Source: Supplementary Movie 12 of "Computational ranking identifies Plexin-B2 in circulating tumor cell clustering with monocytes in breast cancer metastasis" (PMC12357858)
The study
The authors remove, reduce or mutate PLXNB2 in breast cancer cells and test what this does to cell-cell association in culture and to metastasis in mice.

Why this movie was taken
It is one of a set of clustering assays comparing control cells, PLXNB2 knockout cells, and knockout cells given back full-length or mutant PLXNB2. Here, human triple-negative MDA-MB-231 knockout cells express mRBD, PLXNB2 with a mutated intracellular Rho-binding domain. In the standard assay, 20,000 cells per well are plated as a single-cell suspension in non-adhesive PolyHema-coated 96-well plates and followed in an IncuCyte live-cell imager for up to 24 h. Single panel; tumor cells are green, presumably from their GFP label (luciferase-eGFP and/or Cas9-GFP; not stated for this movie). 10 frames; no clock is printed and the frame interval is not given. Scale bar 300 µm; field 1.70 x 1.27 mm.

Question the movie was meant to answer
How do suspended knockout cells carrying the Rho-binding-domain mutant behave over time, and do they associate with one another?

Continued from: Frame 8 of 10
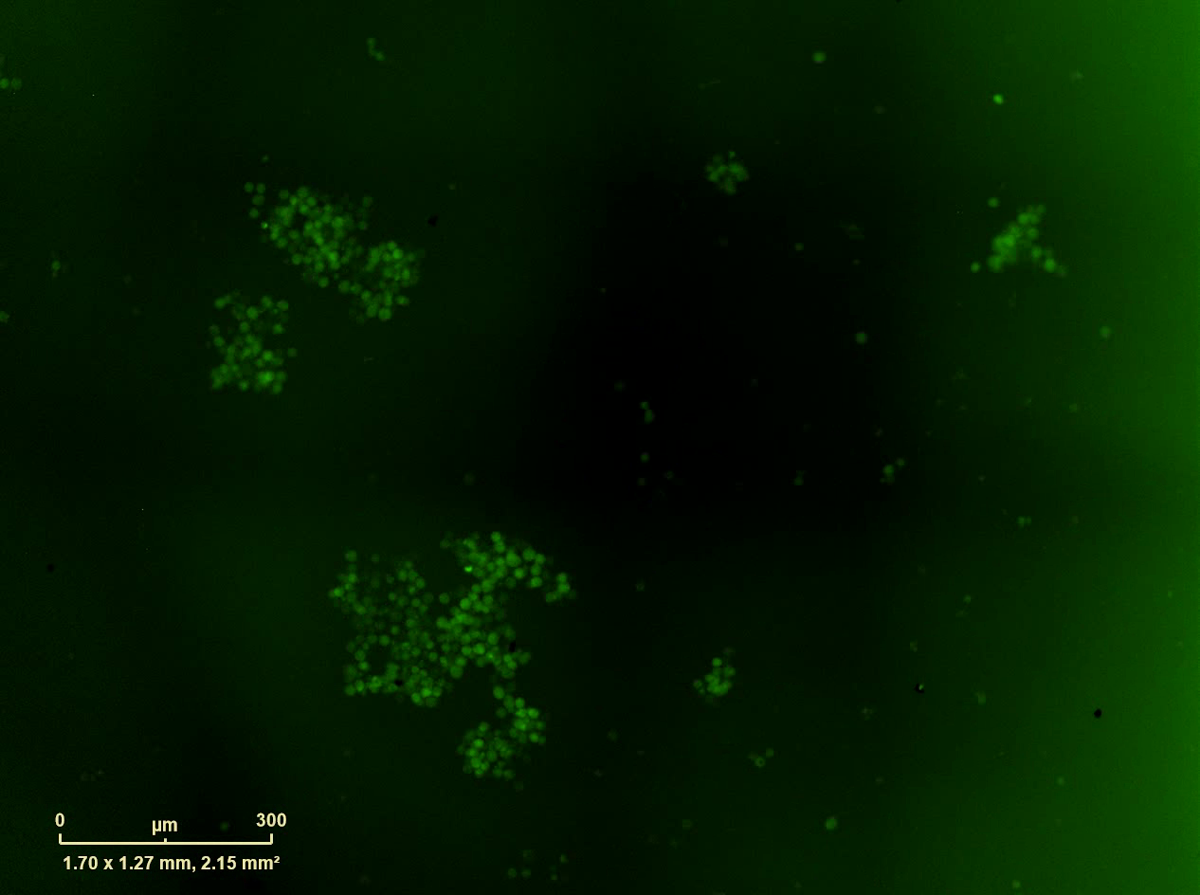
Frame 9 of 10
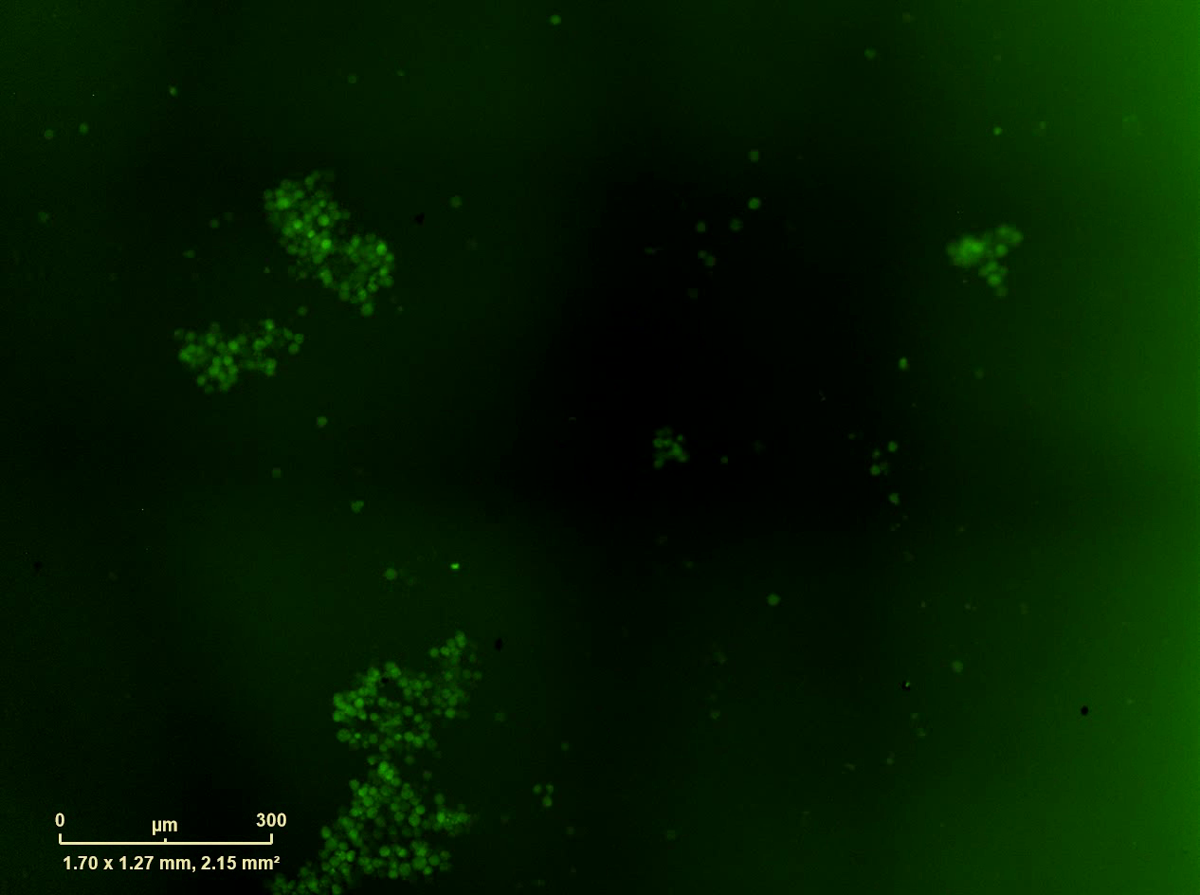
The mutant-expressing cells now show their clearest local tightening, alongside continued loose reshaping. The well-floor specks have moved only about 20 µm, so neighbouring groups can be matched fairly well. The two-lobed assembly keeps its layout but has shortened from about 290 to 260 µm and covers roughly a fifth less area, with fewer loose cells around it. Near the bright margin, a triangular group has gathered in, and outlines in one lobe have merged. Stronger contacts pulled in by cortical actomyosin could do this, although tilting, stacking or shedding of outer cells remain possible.

The patch beside the two-lobed assembly has instead stretched into a knot with an arm. The largest assembly has probably drifted about 170 µm and been rearranged into lobes joined by a narrow, gappy region, now cut off by the field edge. Staying connected while drifting and deforming suggests real but yielding bonds. Without an intact Rho-binding domain, some tightening therefore seems possible, but it is uneven.

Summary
Non-adhesive plastic denies these MDA-MB-231 cells traction, so settling and fluid flow probably bring them together, and cell-cell bonds decide whether they stay. No clock or interval is given (the standard assay runs up to 24 h), so times are frame numbers; the tenth frame only repeats the ninth. In frame 1, the PLXNB2-knockout cells carrying mRBD are mostly dispersed, round singles. Small groups exceed random scatter from frame 2, and by frames 3–4 chains and open patches have formed, carried some 350 µm between frames by flow. In frame 5, patches reach roughly fifty cells and strings over 400 µm. In frames 7–8, a few large assemblies dominate and singles are fewer; the largest spans about 350 µm. This fits groups joining groups, and one patch probably gained a second lobe in frame 8, although no joining was caught directly. In frame 9, some groups have tightened modestly, while the largest assembly remains lobed and gappy. Gathering therefore ran ahead of compaction, as expected if bonds hold cells but cortical tension draws them together slowly or unevenly. Drift and field shifts limited tracking, and the cell area in view fell by about 40% from frame 4 to frame 9, so part of the thinning reflects cells leaving or stacking.

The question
The movie answers this partly. Knockout cells carrying the Rho-binding-domain mutant do associate: dispersed cells in frame 1 become open groups in frames 3–5 and large assemblies in frames 7–9. Assemblies that probably stayed connected while drifting and deforming (frames 8–9) support real adhesion over chance crowding, but bond strength was not tested. Tightening is local and incomplete. An intact Rho-binding domain is therefore not strictly required for association, but this says little about the mutant protein, because in the matching movies control cells and knockout cells without added PLXNB2 also gather into large open assemblies, in these fields larger than the mutant's. The full-length rescue movie opens with cells already clustered, so its timing cannot be aligned. In other cells the same kind of mutant partly restored Plexin-B2 function (human embryonic stem cell colonies, PMC8517024). Whether it rescues clustering here needs replicates, matched times and whole-well measurements.

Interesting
First, the large assemblies look like thin rafts with holes and resolvable cells (frames 7–9), rather than compact spheroids. In the full-length rescue movie, ragged assemblies later become dense, bright bodies, a state not reached here, although that movie is longer and apparently starts later. Adhesion may be separable from actomyosin-driven compaction. I am moderately sure of the openness, less of the thickness or of any genotype difference. Confocal stacks with F-actin and phospho-myosin staining, plus myosin inhibition in control and mutant cells at matched times, would test this.

Second, compaction is uneven: small tufts become rosettes in frame 8, and in frame 9 a small triangular group has merged outlines while the largest assembly stays open. Cluster age, size or mutant-protein level might set tightening. Confidence is low because stacking or tilting could mimic it. Tracking whole wells while measuring surface PLXNB2 per cell would help.

Third, some cells remain single late (frame 9). They may be dying, poorly adhesive or low in mRBD, or simply have met no partner. Their presence is clear, the cause is not. Viability dyes, sorting and re-plating singles, and PLXNB2 staining would distinguish these.

